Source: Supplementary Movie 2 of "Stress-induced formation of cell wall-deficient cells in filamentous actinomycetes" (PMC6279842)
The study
The authors grow filamentous actinomycetes, soil bacteria that normally grow as branching hyphae extending at their tips, in media with high levels of osmolytes such as sucrose, and examine how this hyperosmotic stress affects growth and cell shape.

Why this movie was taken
It is part of the live imaging of young Kitasatospora viridifaciens under hyperosmotic stress. Spores, apparently wild type, were pre-germinated for 5 h in TSBS medium, placed in an imaging dish and covered with a patch of LPMA, a solid medium with 20% sucrose, at 30 °C. Single panel, greyscale transmitted light; no fluorescent marker is described. Z-stacks (1 µm spacing, 40x water immersion objective) were taken every 5 min; frames are average intensity projections of the in-focus planes, with brightness equalised over time. The printed clock runs from 0 to 770 min over 155 frames. Scale bar 10 µm. No structures are labelled in the frames.

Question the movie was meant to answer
How do a germling and its hyphae grow and change shape over time on this medium, and what, if anything, appears around them, where and when?

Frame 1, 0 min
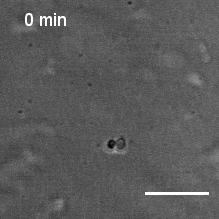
Two touching *Kitasatospora* spores begin the movie at different stages of waking. One is compact, about 1.2 µm across, and strongly dark, so its contents are probably still dense and dehydrated. Its neighbour is nearer 1.5-2 µm, with a paler interior inside a thin dark outline, as expected of a spore that has taken up water and swollen. A slight dark thickening at the swollen spore's upper edge may mark a future germination site, but neither spore has a germ tube yet, despite 5 h of pre-germination.

In filamentous actinomycetes generally, a germinating spore establishes a polar growth site where DivIVA organises the wall-building machinery. New peptidoglycan is inserted at the tip while turgor stretches it, and behind the tip the older wall holds the hypha's cylindrical shape. Branches arise when new DivIVA foci form along the lateral wall, and occasional cross-walls divide the hypha into multi-genome compartments.

The sucrose patch challenges this arrangement. High external osmolarity draws water out, lowers turgor and may uncouple membrane and cytoplasm growth from wall synthesis. It also cushions any cell with a weak or missing wall against bursting. The movie therefore tests whether tip growth starts, keeps its shape and stays intact. The medium around the spores shows no cell-derived structures so far.

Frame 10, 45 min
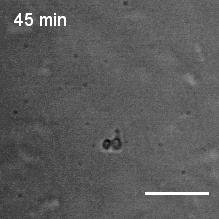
The more swollen spore has broken symmetry and germinated: a germ tube emerges from the site of the dark thickening seen at the start, which supports reading that spot as the germination site. A small nub is present by 10 min, and by 45 min its dark tip lies roughly 1.3 µm beyond the spore. Growth of only about 2 µm per hour suggests a young tip still assembling its DivIVA-guided wall machinery, perhaps with low turgor in sucrose. The stalk behind the tip is faint, probably because the tube is thin or tilts out of focus. Continuity with the spore is therefore inferred, and a released droplet is not fully excluded.

The companion spore is catching up. It has enlarged to about 1.4 by 1.8 µm and its interior has paled, consistent with water entering and its contents becoming less dense. Sucrose thus has not prevented spore swelling or polar outgrowth.

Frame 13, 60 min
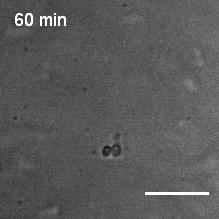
The germling is still extending slowly. Its distal dark end lies roughly 1.6 µm beyond the spore wall, up from about 1.3 µm, so growth remains near 1 to 2 µm per hour with no acceleration yet. That end has also become broader and paler, about 1 µm across instead of a compact dot. A swelling young tip would look like this if new wall were soft or poorly confined to the apex, but a tube tilting out of focus would too. The spore now tapers slightly toward the outgrowth, modestly favouring a continuous germ tube. The stalk is still not resolved, however, so a detached droplet stays possible.

The companion spore is a little rounder with a slightly paler centre, consistent with continued hydration, but it has no germ tube. A faint speck beside it was already present at 45 min and keeps its distance, so there is no reason to call it a cell product.

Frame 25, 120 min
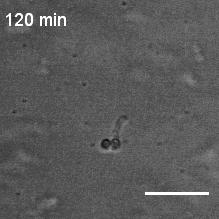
The germling has established sustained polar growth. A continuous, roughly cylindrical tube now joins the spore to its tip, so the detached-droplet alternative can be dropped. The tube lengthens from about 1.6 to about 4 µm along its axis, fairly steadily at 2-2.5 µm per hour. This is only slightly faster than before, consistent with, but not proof of, low turgor in sucrose limiting wall expansion.

Its width stays near 0.8-1 µm, so the broad tip at 60 min did not become a bulge, and the wall behind the apex is evidently confining the tube. Near the end of the interval the apex turns sharply sideways into a short hook. Probably the growth zone has shifted off-centre on the apex or met resistance from the gel; the frames cannot distinguish these.

The companion spore remains rounded and pale-centred without a germ tube, and no branch or released cell-like body is visible.

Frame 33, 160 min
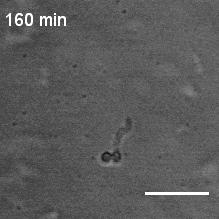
The germ tube keeps growing from its tip, and its apex has turned again. The sideways hook first becomes oblique, then by about 145 min the dark end swings back toward the tube's original heading and extends that way, leaving a sinuous filament. The bend now lies behind the tip, as expected if new wall is added at the apex while older wall keeps its shape. The brief deviation fits a DivIVA-organised growth zone wandering across the apex, though steering around a gel obstacle could do the same.

Measured along its curve, the tube lengthens from about 4 to 6 µm, or roughly 3 µm per hour, perhaps slightly faster than before. Width remains near 1 µm, with no bulging despite the sucrose. The darker distal segment may hold denser cytoplasm, but focus could also explain it.

The companion spore still has no germ tube, and no branch or cell-derived body is visible; the late shift of both spores is shared with the background.

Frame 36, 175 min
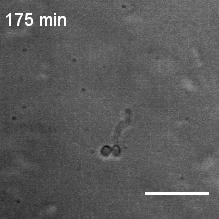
The germ tube keeps adding wall at its apex, but gains little. Once the shift shared by the spores and background is subtracted, its tip advances only about 0.4 µm, or roughly 1.5 µm per hour. This is about half the previous estimate, but over 15 minutes the difference is within measurement error, so the apparent acceleration by 160 min should not be taken as a trend.

The earlier bend stays at the same distance from the spore while the segment beyond it lengthens. This supports apical growth, with older wall already fixed in shape. The tube remains about 1 µm wide, so sucrose is not visibly loosening its shape.

The parent spore looks paler, with a thinner outline. It may be passing contents into the tube, but both spores change contrast together, so focus is the safer explanation. The companion has no germ tube, and no branch or released body is visible; the faint specks beside the spores were already present.

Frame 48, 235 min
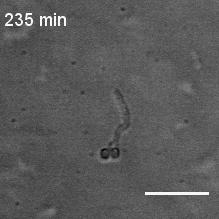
The germling has shifted into faster apical growth. Its tip gains only a little until about 195 min, then advances steadily at roughly 4 µm per hour, taking the tube from about 6.5 to about 10.5 µm along its curve. The old bend stays at the same distance from the spores while all the added length lies beyond it, so wall synthesis is still confined to the tip. The speed-up probably reflects a maturing polar machinery, perhaps with osmotic adjustment partly restoring turgor. The new segment curves smoothly, suggesting gradual drift of the growth zone rather than the earlier abrupt turn, and it keeps a width of about 1 µm.

By 235 min a small dark nub lies at the tube's base, above the junction of the two spores. It could be a basal branch or the companion's first germ tube, but a refocused tube base or an adjacent droplet remains possible. The spores' squarer outlines may also be a focus effect. No clearly detached body has appeared.

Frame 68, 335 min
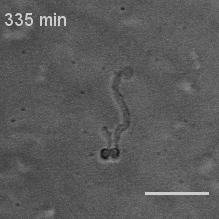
The first hypha abruptly stops extending and a rounded body appears at its apex. Its tip gains about 2 µm from 235 to 250 min, roughly 8 µm per hour, and the tube reaches about 13 µm along its curve by 260 min, still blunt and about 1 µm wide. By 265 min a pale, thinly outlined body about 2 µm across abuts the apex, where nothing was visible five minutes earlier. Even the fastest tip growth here would add less than 1 µm in that time, so membrane and cytoplasm probably pushed out through a weak apical wall, cushioned by sucrose. Under osmotic stress *K. viridifaciens* is known to release DNA-containing S-cells from tips whose growth has arrested [PMC10117811]. Sudden ballooning of the apex itself is possible too: from about 285 min a thin outline links tip and body, giving the hypha a hooked look, and no marker reports wall or membrane. The body keeps its place to 335 min while the tube adds no length.

The nub at the base has become a second germ tube, now about 3.5 µm long and slimmer than the first, so a droplet can be dropped. Its stalk runs to the junction of the two spores. Late germination of the companion is more likely, though a faint cross-link to the first hypha leaves a basal branch possible. It extends fastest between about 250 and 285 min, then bends near its tip and slows.

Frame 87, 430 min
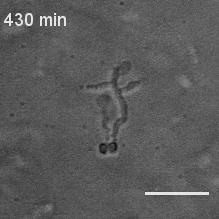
The first hypha has moved its growth from the apex to its flanks. Its apex gains no distance from the spores and still carries the rounded body, about 1.7-2 µm across and little changed in size. A nub bulges from the subapical wall between about 355 and 370 min and becomes the branch farther from the apex. A second, thinner branch leaves the opposite side nearer the apex by 390 min. By 430 min the proximal branch is about 3.5 µm long and the distal one about 4 µm, ending just short of a speck that already lay in the gel. In *Streptomyces*, osmotic upshift arrests the main tips for 2-3 h, after which growth resumes from new lateral branches; DivIVA stays at the arrested tip [PMC10117811]. Something similar probably happens here.

The second germ tube extends by about 2 µm from 375 to 395 min, then its end rounds up. The rounded end grows from about 1.2 µm across at 395 min to about 2 µm by 415 min, set off from the shaft by a paler neck, and the whole reaches about 6.5 µm by 430 min. This could be local failure of wall confinement, or membrane and cytoplasm beginning to extrude without a full wall. It fills over about 20 min, much more slowly than the body at the first apex. Without a wall marker the choice remains a guess. No clearly detached body is visible.

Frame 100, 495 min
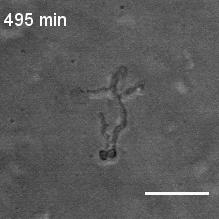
The distal branch has stopped extending as a tube and pushed out a rounded body at its tip. The body is absent at 430 min but about 2 µm across by 435 min, and widens to roughly 2.5-2.8 µm by 480 min before looking fainter. The branch itself stays near 4 µm long. Formation within five minutes, after hours of growth at a few µm per hour, is hard to explain by ordinary wall-building. More likely membrane and cytoplasm escaped through a weak apical wall, with sucrose preventing bursting, though wall loss remains a guess without a marker. The dark dot on the body's rim is the speck already in the gel there, not a structure of the cell. Attachment to the tip is unresolved.

The second germ tube's rounded end appears to come free. Between about 440 and 460 min it shifts roughly 1 µm toward the first hypha, leaving a gap beyond the slim shaft, and it has nearly faded by 475 min. Release as a separate body that then leaves focus or lyses fits better than a permanently swollen wall. The proximal branch gains less than 1 µm, and by 455-475 min its tip ends in a rounded knob about 1 µm across that becomes more refractile from 485 min, perhaps an early extrusion. The body at the first apex persists, so every tip in the colony now carries a rounded end or has lost one.

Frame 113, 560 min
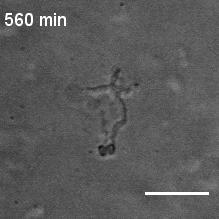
The second germ tube appears to empty into a new rounded body. At 505 min a body about 1.6 µm across sits just beyond its tip, where none was visible at 500 min, and the shaft loses about half its contrast while the first hypha stays sharp. Probably cytoplasm escaped through a weak apex inside its membrane. The shaft partly darkens again by 540-560 min, however, so complete emptying is not shown and focus contributes. The body widens to about 2 µm and blurs without dispersing, as expected if gel and sucrose protect it.

The rounded body at the first hypha's apex also seems to be displaced. It still sits in the curved end at 540 min, but by 545 min the hypha ends in a straight, narrow, dark tip and an oval pale body lies about 2 µm away, in the fork beside the proximal branch. Release of the apical contents is probable, though collapse or tilting of the end could look similar. The distal branch's body persists, pale and diffuse. A small smudge lies beside the proximal branch's tip from about 515 min, possibly shed from it, while that branch thins without lengthening and its tip becomes a compact dark dot. Net hyphal growth has stopped, and whether any body is wall-less remains unresolved.

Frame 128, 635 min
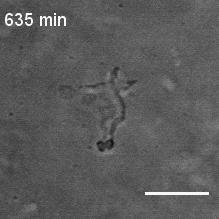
The colony now holds its extruded contents as separate, persistent rounded bodies, while its hyphae stay arrested. The distal branch's body is large and diffuse until about 605 min, then becomes a well-defined outline about 2-2.7 µm across by 625-635 min. It has drifted away from the branch, and its near edge stands about 1 µm from the visible end, favouring detachment, although a thin or emptied connection could be invisible. The body beyond the second germ tube also persists at about 2 µm. Another rounded outline becomes clearer between that tube's shaft and the first hypha, so this germ tube may have shed material more than once. Limited growth and survival without bursting fit membrane-bound, wall-deficient cells protected by sucrose, though neither missing wall nor viability is shown.

The proximal branch's tip changes from a dark dot to a thicker wedge without clear elongation, perhaps another weak apex filling, or tilt. The oval body in the fork breaks up into faint, mottled outlines and is no longer distinct by 635 min; it may have lysed, deformed or left focus. Spore-to-tip distance falls slightly, but in-focus specks converge similarly, so this is not hyphal retraction.

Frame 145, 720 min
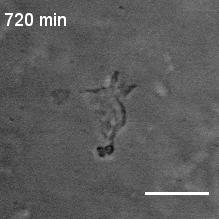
The colony's shed material persists while its hyphae remain arrested. The distal branch's body stays a separate cell-like object about 2.5-3 µm across, and its gap from the branch end widens from about 1 to 2 µm. Out-of-focus material drifts the same way, whereas specks in the hypha's own plane do not, so shifting gel probably carries the body. That it moves independently of the hypha strengthens the case for detachment, but is not active movement.

Beside the second germ tube, an additional small rounded outline appears by 645-650 min next to the older body, and both are clearest to 665 min. From about 675 min the older body flattens, and by about 700 min the group has blurred into a mottled patch. The bodies may be deforming, lysing or leaving focus.

The hyphae show no lasting loss of contents. The distal branch fades around 670-690 min but recovers its contrast by 720 min, and the first hypha's shaft stays as dark as before, so the fading is probably focus. The hypha near the fork remains paler than in its first hours there, as it has been since about 550 min. The proximal branch stays a thick dark wedge without lengthening, and a pale patch develops beside it in the fork from about 695 min, possibly a body. The companion spore's lobed look at 720 min coincides with a whole-colony shift, so a focus change is likelier than collapse.

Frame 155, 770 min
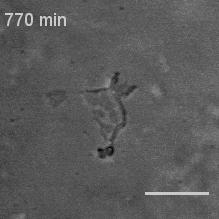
The colony ends the movie arrested, but much of its shed material survives as a cluster of faint bodies rather than dispersing. Several pale, rounded outlines, roughly 1-2 µm each, are clearer again from about 730 min and fill the space between the second germ tube, the first hypha and the distal branch. The blurring at 720 min was therefore probably focus, not wholesale lysis. Their number is uncertain because they overlap, and new extrusion cannot be separated from older bodies coming into view. A pale rounded patch also lies in the fork beside the proximal branch, perhaps material from that branch or from the first apex.

The distal branch's body becomes more angular and about 3 µm wide, perhaps deforming or losing internal pressure. The branch's end keeps its place while the body drifts on with the out-of-focus background, so the gap reaches 2.5 µm or more and the body is almost certainly no longer held by the tip.

The first hypha's shaft and the branches keep their contrast, and the second germ tube's shaft persists as a faint trace, consistent with residual wall. None of the tips has resumed growth. Overall, polar growth gave way to tip arrest, branching and probable extrusion of wall-deficient cells, though missing wall and viability remain unproven.

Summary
A *Kitasatospora* hypha normally elongates by inserting wall at its tip, probably guided by DivIVA, while older wall behind keeps its shape. In 20% sucrose this held for over 4 h. One spore formed a nub by 10 min and a continuous tube by 120 min. The tube grew at 2-3 µm per hour, then faster from about 195 min, reaching about 13 µm at 260 min. It then stopped, and by 265 min a rounded body about 2 µm across sat at its apex. A second germ tube, probably the companion spore's, appeared around 235 min. Growth moved to two subapical branches, visible from about 370 and 390 min. More rounded bodies followed: at the second germ tube (395-415 min), at the distal branch's tip (435 min) and again beyond the second germ tube (505 min), while net elongation stopped. Probably membrane and cytoplasm escaped through weak tip walls and sucrose cushioned them. Several bodies persisted to 770 min, the distal branch's one apparently detached.

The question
The movie answers this largely. It shows growth and shape clearly: polar extension (0-260 min), arrest of the first tip with a rounded body (265 min), branching (370-430 min), then no net elongation. Pale, rounded bodies of roughly 1-3 µm appear around the germling, always first at tips: the first hypha's apex (265 min), the second germ tube (395 and 505 min) and the distal branch (435 min), with a smaller knob at the proximal branch (455-475 min). A cluster later fills the space between the hyphae (635 and 770 min). Whether the first apical body was extruded or was a swollen apex, and the cluster's number and origin, are less clear, because bodies are faint and drift through focus. Missing wall, DNA content and viability are not shown here; other work describes such bodies in this species as viable, DNA-containing S-cells released after apical arrest [PMC10117811].

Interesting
1. The distal branch's body reached about 2 µm within 5 min. As a sphere it would hold about 4 µm³, more than the roughly 2 µm³ that a 4 µm branch up to 0.8 µm wide could supply. Cytoplasm may flow in from the parent hypha, or the body may take up water. Confidence is moderate to low, since its depth is unknown. Cytoplasmic GFP with a membrane dye would distinguish these.

2. A branch nub appeared subapically roughly 100 min after the first apex stopped. In *Streptomyces*, osmotic upshift likewise arrests tips for 2-3 h before lateral branches form [PMC10117811]. Here the arrest came hours after exposure and together with the apical body, so loss of the tip's integrity, rather than the osmotic shift itself, may trigger branching. The order is clear, but the cause is a guess. DivIVA fusion imaging, or laser ablation of tips without sucrose, would test it.

3. Tips of every age ended in rounded bodies, old and new, and none resumed growth. In another germling of the same study, bodies appeared beside an arrested tip at about 425 min and a new tip grew on by 540 min. Whether a tip recovers may depend on how much content it loses. Confidence is low, from two colonies. Fluorescent D-amino acid labelling across many germlings, relating body volume to regrowth, would test it.

